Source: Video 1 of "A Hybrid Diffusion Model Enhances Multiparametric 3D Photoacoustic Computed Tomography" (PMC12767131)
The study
The authors image live animals with a 1024-element hemispherical ultrasound array, which detects sound waves produced when tissue absorbs laser pulses. They test whether a trained image model can be used with data from far fewer elements.

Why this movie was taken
It shows the brain vessels of a live rat, including the superior sagittal sinus, during an oxygen challenge in which inhaled gas alternates between 90% oxygen/10% nitrogen and 10% oxygen/90% nitrogen. No dye is mentioned; the contrast comes from haemoglobin. Colour gives oxygen saturation (sO2), 0% blue to 100% red, calculated from images at several laser wavelengths; brightness probably follows signal strength (not stated). Left: all 1024 elements (reference). Middle: a cluster of 128 neighbouring elements. Right: the 128-element data after processing by the transfer-trained model. The clock runs from 0 to 360 s, about 1 s per distinct frame. Gas switch times are not printed in the frames shown; no scale bar.

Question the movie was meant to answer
Does sO2 in the brain vessels change during the oxygen challenge, when and where, and how do the three panels compare in vessel detail and colour?

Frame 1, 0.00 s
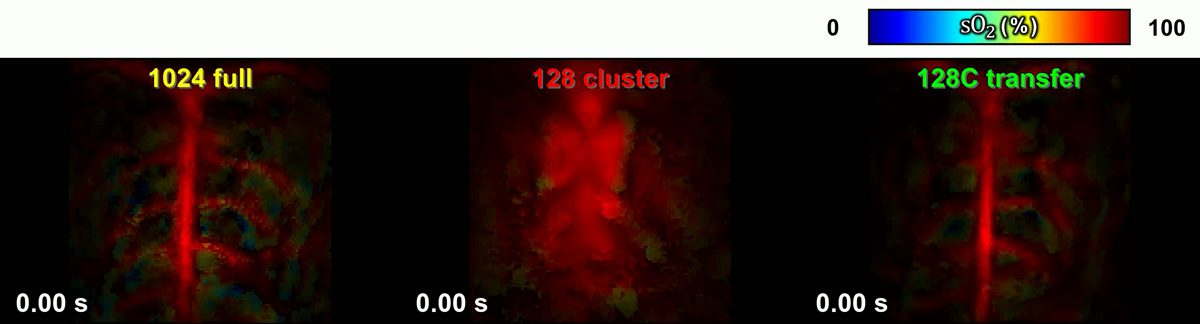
The rat's cortex drains its blood through veins that run across the brain surface into the superior sagittal sinus, the large midline channel seen in the full-array panel with paired side branches, probably cortical veins, joining it. Haemoglobin in red cells is both the contrast and the oxygen sensor, because its absorption spectrum changes when it binds oxygen. Sinus saturation reflects what arterial blood delivers minus what neurons and glia consume, so it depends on inhaled oxygen, blood flow and metabolism. Switching to 10% oxygen should lower arterial saturation and, with it, venous saturation; cerebral vessels usually dilate in hypoxia, which partly defends delivery.

At time zero the sinus and its main branches read near the high end of the sO2 scale, so the blood is well oxygenated. This fits a start on 90% oxygen, although the gas is not marked and absolute values may be biased by wavelength-dependent light loss in tissue. Patchy lower values between vessels come from weak signal and are less trustworthy as tissue oxygenation.

The 128-element cluster also reads high, but it smears the sinus into broad lobes that are not anatomy. The transferred model recovers a narrow sinus and its larger branches, with similar saturation but fewer fine vessels than the reference.

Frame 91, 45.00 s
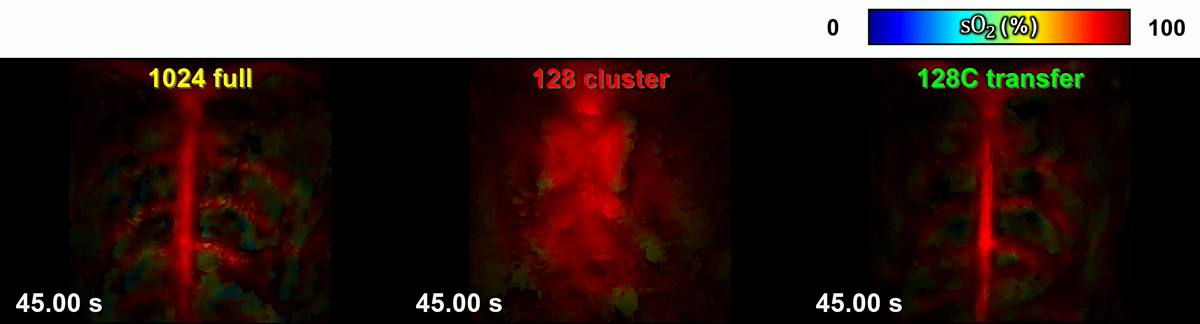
The rat's brain is holding a steady oxygen balance: apart from lapses of a second each, the superior sagittal sinus and the branches joining it stay near the high end of the sO2 scale for these 45 s. Delivery by arterial blood and consumption by neurons and glia are therefore probably still matched. A rat's lungs and circulation usually pass a change in inhaled oxygen to the blood within seconds to tens of seconds, so the animal is most likely still breathing 90% oxygen, although a very recent switch cannot be excluded.

The lapses come at 16, 19 and 21 s. At 19 s the full-array sinus reads about 60% and its branches about 50%, yet both are high at 18 and 20 s. The venous pool cannot empty and refill with oxygen that fast. The cluster breaks into sharp ripples and the transferred model bands its sinus in the same second, as expected if the head moves between laser wavelengths, perhaps with a breath; such motion is known to corrupt sO2 (PMC9775698). The model's sinus stays near 86%, so it mutes the excursion.

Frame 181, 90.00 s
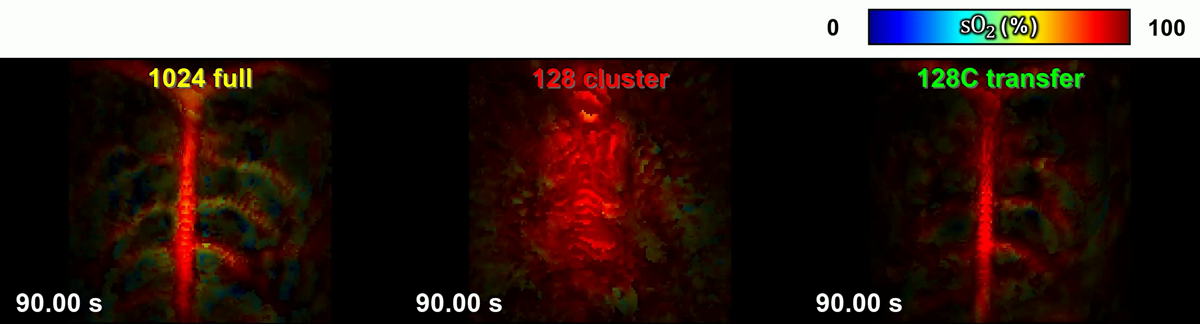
The rat's brain still shows no sustained fall in venous oxygen, but one-second lapses are now frequent. In the full-array reference, the superior sagittal sinus drops to about 67-77% at 49, 53, 55, 57, 72, 79, 81, 83, 87 and 89 s, with its branches usually lower still, and returns to the high end in between. At 90 s the sinus is nearly restored and the branches still lag.

Venous blood cannot lose and regain oxygen every other second through the lungs. At 53 and 72 s very low values flank the sinus along its edges, as expected if the vessel shifts between laser wavelengths, and the cluster ripples in the same seconds. Some lapses alternate every 2 s (53-57, 79-83, 87-89 s), so a rhythm such as breathing, sampled about once a second, could be the source, though this is a guess.

The animal is therefore probably still on 90% oxygen, or a switch is too recent to show. The transferred model's sinus stays at about 87% throughout, so its steadiness cannot by itself rule out a brief real change.

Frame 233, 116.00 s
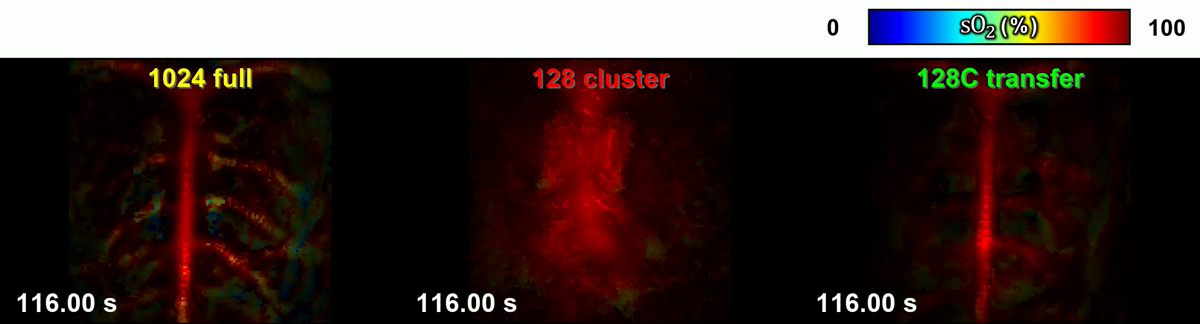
The rat's venous oxygen still shows no sustained fall, but the strongest abrupt excursion of this interval stands out. The full-array superior sagittal sinus reads high apart from a mild banded dip at 106 s, then drops to about 60% along most of its length at 112 s, with its branches near 50%, and is high again at 113 s. A change of inhaled gas must first wash through lungs, arteries and brain, so a hypoxic fall with full recovery in a second is not plausible.

At 112 s the sinus also alternates between higher and lower bands, which continuously flowing blood should not do, and the cluster panel breaks into similar sharp ripples. A breath or body movement that misaligns the wavelengths is the likelier cause, as for the earlier lapses.

At 116 s the reference branches keep mid-range specks, too patchy to show the onset of hypoxia. The transferred model ripples at 112 s but its sinus stays high, so it does not reproduce the reference's dip.

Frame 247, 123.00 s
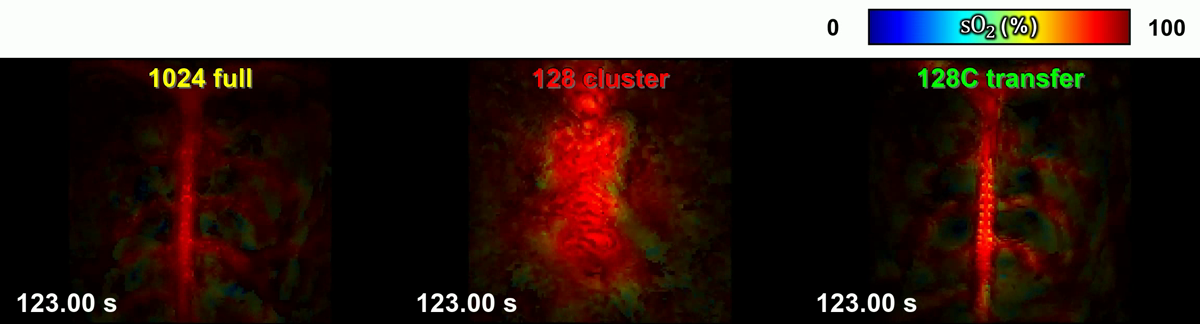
The rat's venous blood again ends the interval well oxygenated, after two more one-second excursions. The full-array superior sagittal sinus is high at 117 s, falls to banded upper-middle values at 118 s with its branches, is fully high at 119 s, dips again at 120 s, and reads high from 121 to 123 s. A gas switch would have to desaturate and reoxygenate the whole venous pool twice within 4 s, which is implausible. At 120 s much of the sinus core is high while low values flank its edges, as expected if the vessel shifted slightly between wavelengths.

The 112 and 118 s excursions are 6 s apart and could reflect breaths or body movements; hypoxia can stimulate breathing, but nothing here shows that it has.

At 123 s the cluster ripples and the transferred model beads its sinus, while the reference is smooth but nearer the very top of the scale than at 122 s. Movement may therefore push the reference upward as well as downward, so a smooth reading is not automatically an undisturbed one. The model largely misses the 118 and 120 s dips.

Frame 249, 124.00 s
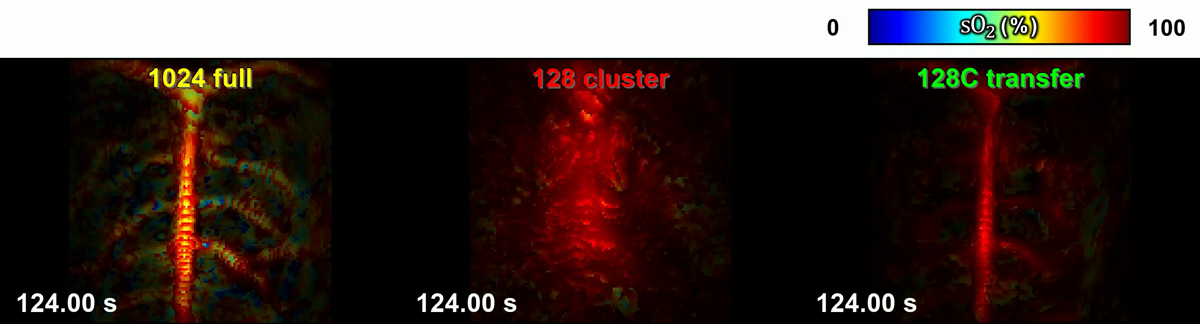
The rat's sinus blood probably has not lost oxygen here, although the full-array reference shows another brief excursion. Within 1 s the superior sagittal sinus goes from smoothly high to alternating high and middle bands, and its side branches take on similar cross-stripes. Flowing venous blood would mix rather than hold such fine, regular steps.

The strong dips at 112, 118 and now 124 s are about 6 s apart, hinting at a rhythm, although the 120 s dip falls outside it. If the rat breathes at close to one breath per frame, sampling could turn rapid breathing into this slower beat; that is a guess, and explains the repetition without deeper breaths.

The 128-element cluster still ripples but reads high, and the transferred model's sinus reads high with its branches faint. The same blood cannot have both saturations. The reference's reading therefore swings with movement far more than the other two do, which makes them steadier guides in such seconds, and real hypoxia should still show as a sustained fall in all three.

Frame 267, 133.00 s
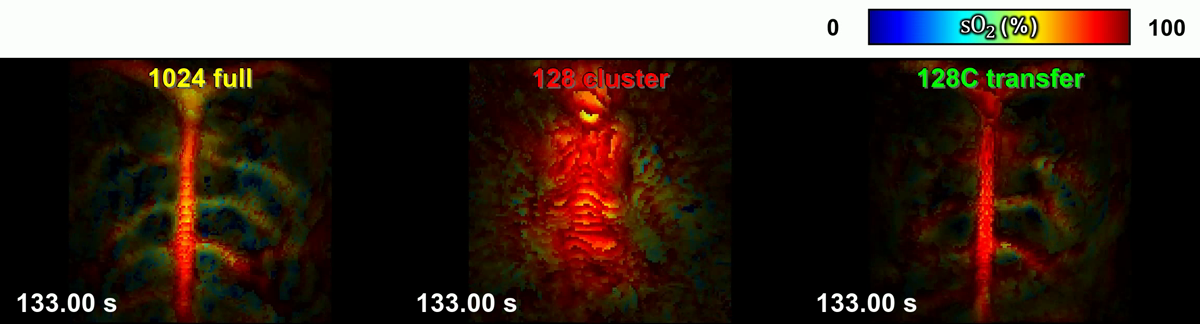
The rat's venous blood still shows no sustained oxygen loss, because each low reading reverses too quickly to be a response to inhaled gas. The full-array sinus and its side branches read high at 126-128 s. The branches fall to upper-middle values at 130 s, with faint bands on the sinus, then recover within a second and fall again, to about 70%, at 133 s. The branches dip more than the sinus they drain into, as expected if thin vessels lose alignment between wavelengths sooner than a wide channel.

The 130 s dip fits the 6 s spacing, but 133 s falls halfway between beats, and the cluster ripples mildly at 127 s. The rhythm may therefore be nearer 3 s; breathing remains a guess.

The cluster ripples at 130 and 133 s, and at 133 s the transferred model beads its sinus and lowers its branches, so all panels are disturbed in the same seconds, which favours shared movement. Early hypoxia in the branches cannot be excluded unless they recover again.

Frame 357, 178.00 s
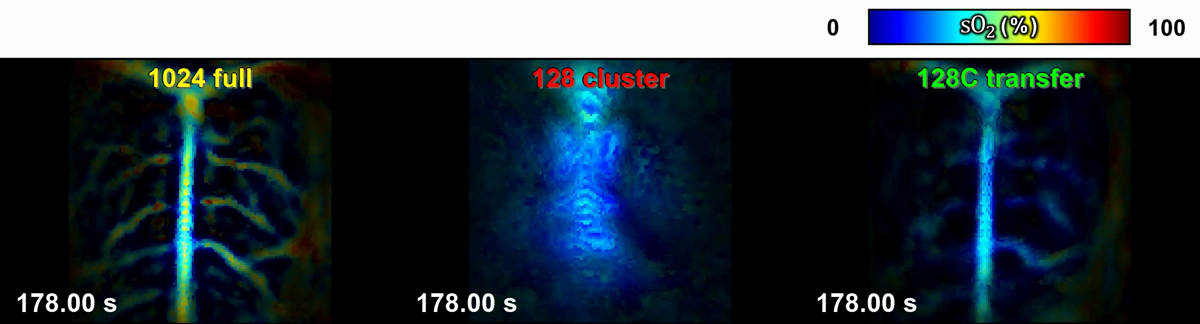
The rat's brain is now losing venous oxygen in a sustained way, the first clear hypoxic response. The sinus and branches recover at 134-135 s, so the 133 s dip was mostly not hypoxia, but all three panels then slip from about 95% to just under 90% by 140 s. After 143 s the fall steepens: the full-array sinus is near 72% at 148 s and 55% at 163 s, with the branches falling alongside. This gradual, network-wide decline fits a switch to 10% oxygen shortly before: lung oxygen washes out, haemoglobin reaches the brain less loaded, and neurons and glia keep extracting oxygen. Dilation probably accompanies it, but no clear widening shows.

The reference's abrupt jumps, downward at 138, 157 and 170 s and upward at 156 and 165 s, are probably movement errors on the real fall. At 178 s its banded sinus reads about 46%, the cluster about 25% and the model about 34%, so the depth of hypoxia is uncertain. The model tracks the decline and keeps the sinus narrow, but its branches are faint and lower than the reference's.

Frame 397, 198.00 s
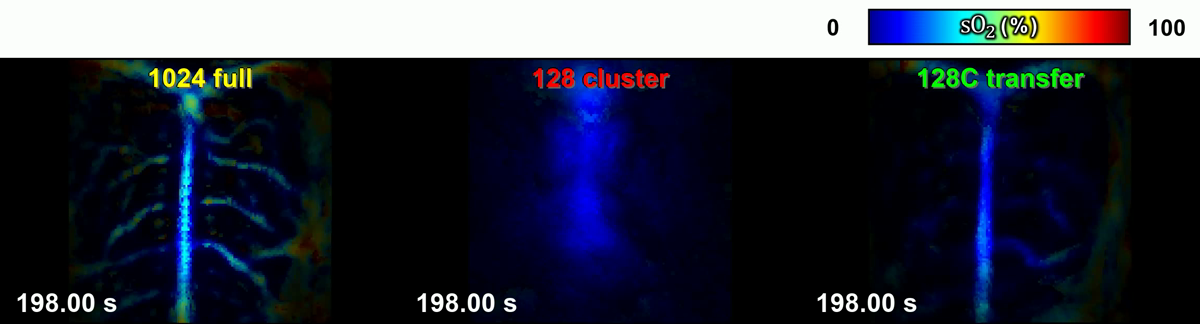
The rat's brain is sinking deeper into hypoxia, probably still breathing 10% oxygen: arteries deliver less oxygen while neurons and glia keep extracting it, so the draining blood becomes more desaturated. The trend is clearest between disturbances, where the full-array sinus slides from about 40% near 180 s to 26-30% at 197-198 s. The unrippled cluster falls to the floor of the scale, at or below about 12%, and the model's sinus to about 18%.

The reference also leaps about within single seconds: up to 54% at 184 s, down to 14% at 185 s, to a smooth near-zero reading at 194 s, and back to 44% at 195 s. Blood cannot do this. The cluster and model ripple in those same seconds, so movement can push the reference either way, and the smooth 194 s reading is no safer than the banded ones.

The direction of change is shared by all panels, but its depth is not: the sparse-detector panels read lower than the reference, and light loss may bias all of them. The model follows the fall but nearly loses the branches, which drop to about 12% where the reference still shows 20-30%.

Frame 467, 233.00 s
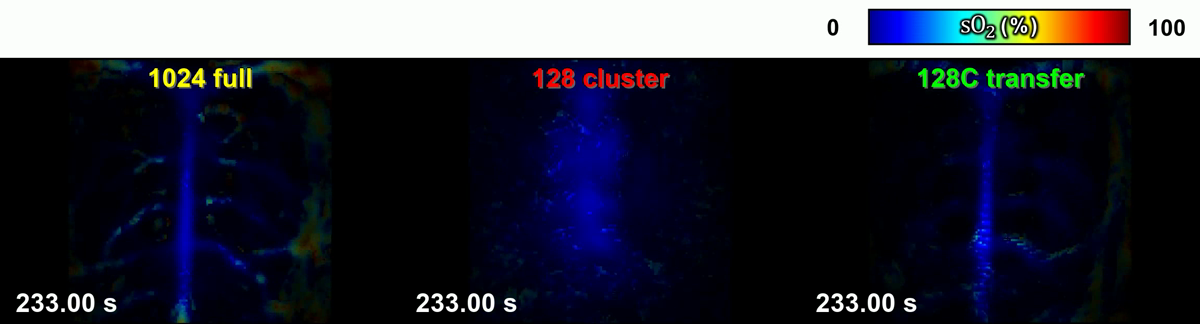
The rat's brain remains in sustained hypoxia, with no sign of reoxygenation, probably because it is still breathing 10% oxygen. Venous saturation has levelled off: between disturbances the full-array sinus stays at about 25-30% and its branches near 21% from 198 to 232 s. A plateau would mean that reduced arterial delivery and tissue consumption have found a new balance, perhaps helped by increased flow, which no clear widening shows.

Single-second excursions ride on it, upward to 45-60% at 203, 214, 220, 225 and 230 s, many of them about 5 s apart, and down to near zero at 213, 231 and 233 s. The reference reads about 25% again one second before 233 s, so the smooth, dark network there is probably one more disturbance, not a sudden oxygen loss.

In people breathing 10% oxygen, sagittal sinus saturation averaged 49%, down from 69% (PMC4904346); readings near zero here are therefore probably biased. The cluster sits at the floor of the scale and the model's sinus near 22%. The model keeps a narrow, low sinus, but its speckled patch at one branch junction has no match in the reference.

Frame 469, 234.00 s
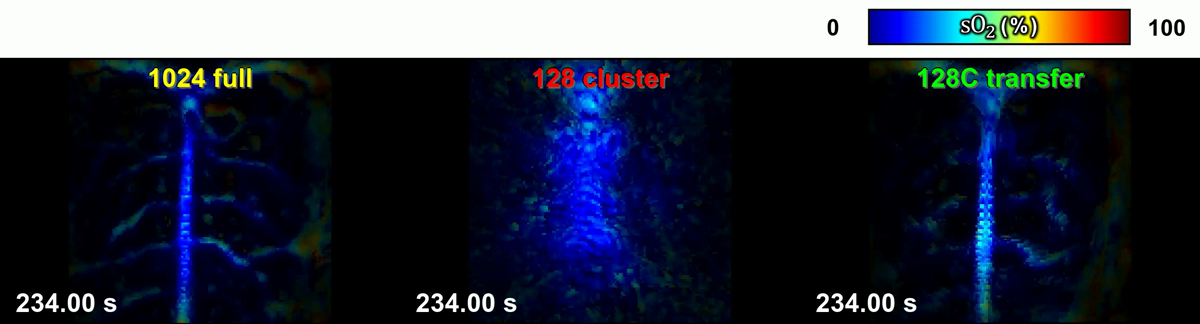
The rat's brain most likely remains hypoxic, and this 1 s rise does not show reoxygenation. The full-array superior sagittal sinus stays low, lifting only slightly as fine cross-bands return, and its branches reappear at low values. Both remain below the 25% or so that the sinus held through the plateau, so the change is at most a partial return from the excursion at 233 s. If the gas had switched back to 90% oxygen, freshly loaded haemoglobin would have to pass through the lungs, arteries and cortical capillaries before brightening the sinus, and should then raise it smoothly over many seconds. A very recent switch cannot be excluded.

The cluster breaks into ripples and the transferred model beads its sinus in the same second, so shared movement is the likelier cause. The model's sinus climbs to about 24% while the reference's reaches only about 15%, particularly in its lower half. The branches' quick return suggests that their fading at 233 s reflected readings at the dark floor of the scale, not lost blood flow.

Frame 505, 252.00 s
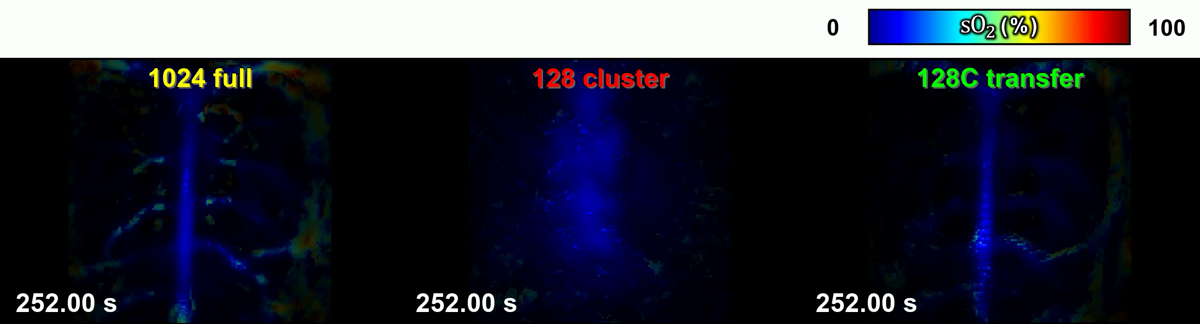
The rat's brain is still hypoxic, so the small rise at 234 s was not the start of reoxygenation: from 235 to 251 s the full-array superior sagittal sinus mostly reads about 25% and its branches about 20%, when freshly loaded haemoglobin should have been raising them. Inhaled oxygen is therefore probably still 10%, with arterial delivery and tissue consumption near a low balance. The quiet seconds of all three panels have drifted 2-3 percentage points lower since about 200 s, so a slow further loss is possible.

The reference jumps to about 52% at 239 s and is nearly back at 240 s, while the cluster stays at its floor, so this is unlikely to be real oxygen. At 247 and 252 s it drops to near zero instead, and at 252 s the cluster and model darken with it and the branches fade, leaving mid-range specks too patchy to count as saturated blood. Because the sinus read 22-25% in the three seconds before, the 252 s reading is more likely a disturbance than a final step down.

The model beads at one branch junction at 252 s while the reference is smooth.

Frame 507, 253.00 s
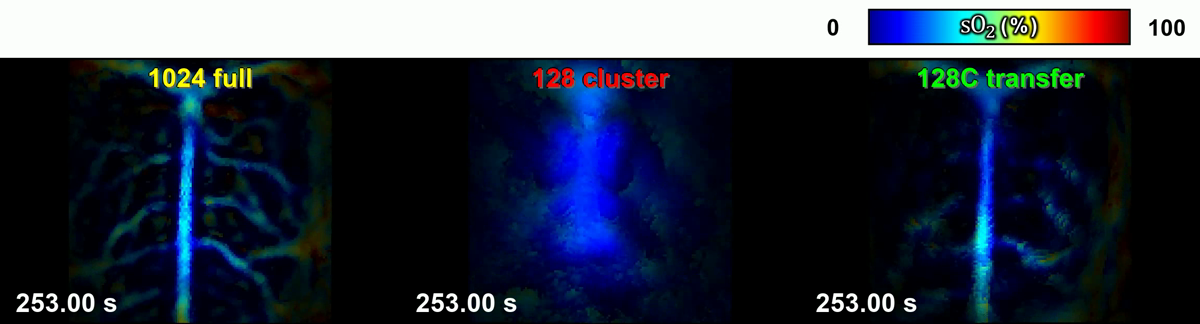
The rat's brain may be starting to reoxygenate, but a 1 s rise is not enough to show it. The full-array superior sagittal sinus lifts from near zero to about 30%, and its branches reappear at similar values. Much of this only undoes the 252 s excursion, because the sinus had been reading 22-25% just before it. If the inhaled gas has returned to 90% oxygen, newly loaded haemoglobin would be crossing the cortical capillaries and leaving more oxygen in the draining veins, and mixing of blood should make that rise gradual.

The cluster gives the better hint. Unlike at 234 s, it rises without sharp ripples, mainly along the midline, and lifts off the floor of the scale that it had held in nearly every quiet second of the plateau. Its flanking lobes stay lower although they are probably smeared signal from the same blood, and the reference sinus is grainy, so movement between wavelengths is not excluded. A real recovery must persist and climb.

The transferred model also rises, most in the sinus's lower half, but breaks its branches into stripes where the reference's are continuous.

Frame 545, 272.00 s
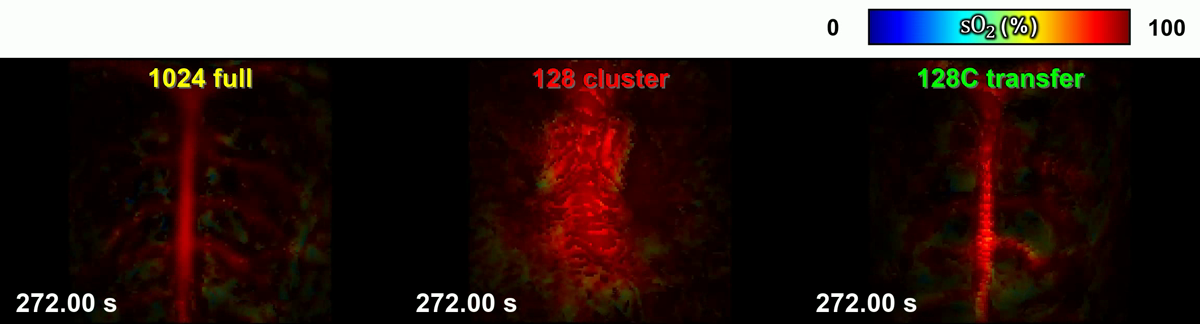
The rat's brain is reoxygenating: the rise at 253 s was probably its start. In the full-array reference, the sinus and branches climb together from about 47% at 256 s to 60% at 259 s and 79% at 267 s, reading high at 269 and 272 s; the cluster and the transferred model climb over the same seconds. This fits a return to 90% oxygen shortly before 253 s, with arteries now delivering much more oxygen relative to what neurons and glia remove. The reference's banded dips at 255, 258, 263, 266 and 270 s reverse within a second or so and are probably movement.

Recovery takes under 20 s, against roughly 50 s for the fall. Haemoglobin probably contributes: it stays nearly full until lung oxygen drops far, but reloads after only a few breaths of rich gas. Hypoxia-raised breathing and flow may help, though neither is shown.

The model follows the rise, but its lower sinus turns high along one edge from 257 s, ahead of most of the reference sinus, and is beaded at 272 s. The reference is smooth then but close to the ceiling of the scale, so part of that last step is probably movement too.

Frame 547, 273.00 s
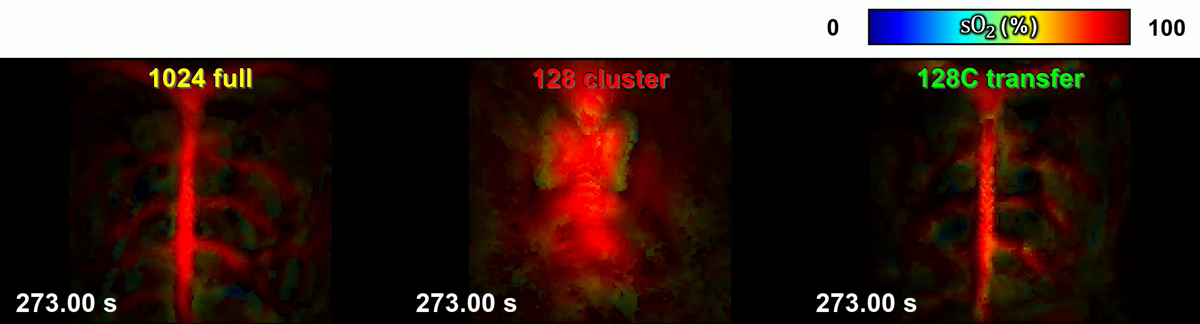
The rat's brain is holding its regained venous oxygen. The full-array superior sagittal sinus and its branches read high at both 272 and 273 s, so arterial delivery is again ample for what neurons and glia remove. The shift from deep to brighter high readings means a slightly lower saturation on this scale, roughly 98% to just under 90%. A real step across the whole network in 1 s is unlikely, and the cluster rippled at 272 s, so the earlier frame was probably pushed to the ceiling by movement and this one is the more trustworthy. It lies a little below the level held before hypoxia, so recovery may not be quite complete, and nothing yet suggests that flow left raised by hypoxia has carried venous saturation above its starting level.

The cluster's sharp ripples largely clear, leaving smoother, high midline signal, so they were not uneven oxygenation. Its middle-value lobe edges have no matching vessels in the reference and are probably smear. The transferred model's sinus stays high but slightly grainy, and its branches reappear patchier than the reference's; their faintness at 272 s was therefore not lost blood flow.

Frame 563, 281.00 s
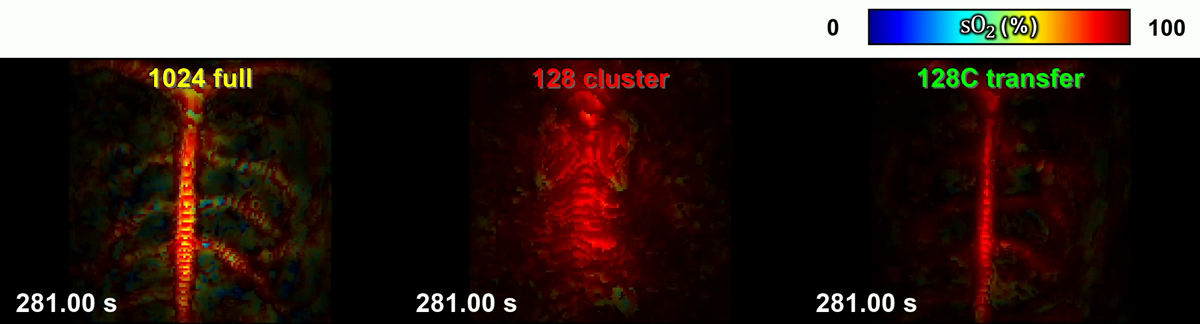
The rat's brain keeps its regained venous oxygen: the full-array superior sagittal sinus reads smoothly high at 276-278 s with its branches, so arterial delivery is again keeping ahead of consumption by neurons and glia. Saturation edges up from just under 90% at 273 s to about 92-95%, close to its level before hypoxia, so there is still no visible sign of an overshoot from raised flow.

The fall of the sinus to banded upper-middle values at 280 s, with branches lower, is probably not new hypoxia. The earlier loss took tens of seconds and spread smoothly, whereas this takes a second. At 281 s the sinus is partly restored, but stripes still cross it and the branches. The cluster ripples sharply yet stays mostly high, and the transferred model's sinus stays high, so movement is likelier. A mild disturbance at 274 s and this one are 6 s apart, echoing the earlier rhythm, possibly breathing.

The model escapes the dip, but its branches are faint at 281 s. A new 10% oxygen switch would need a sustained fall.

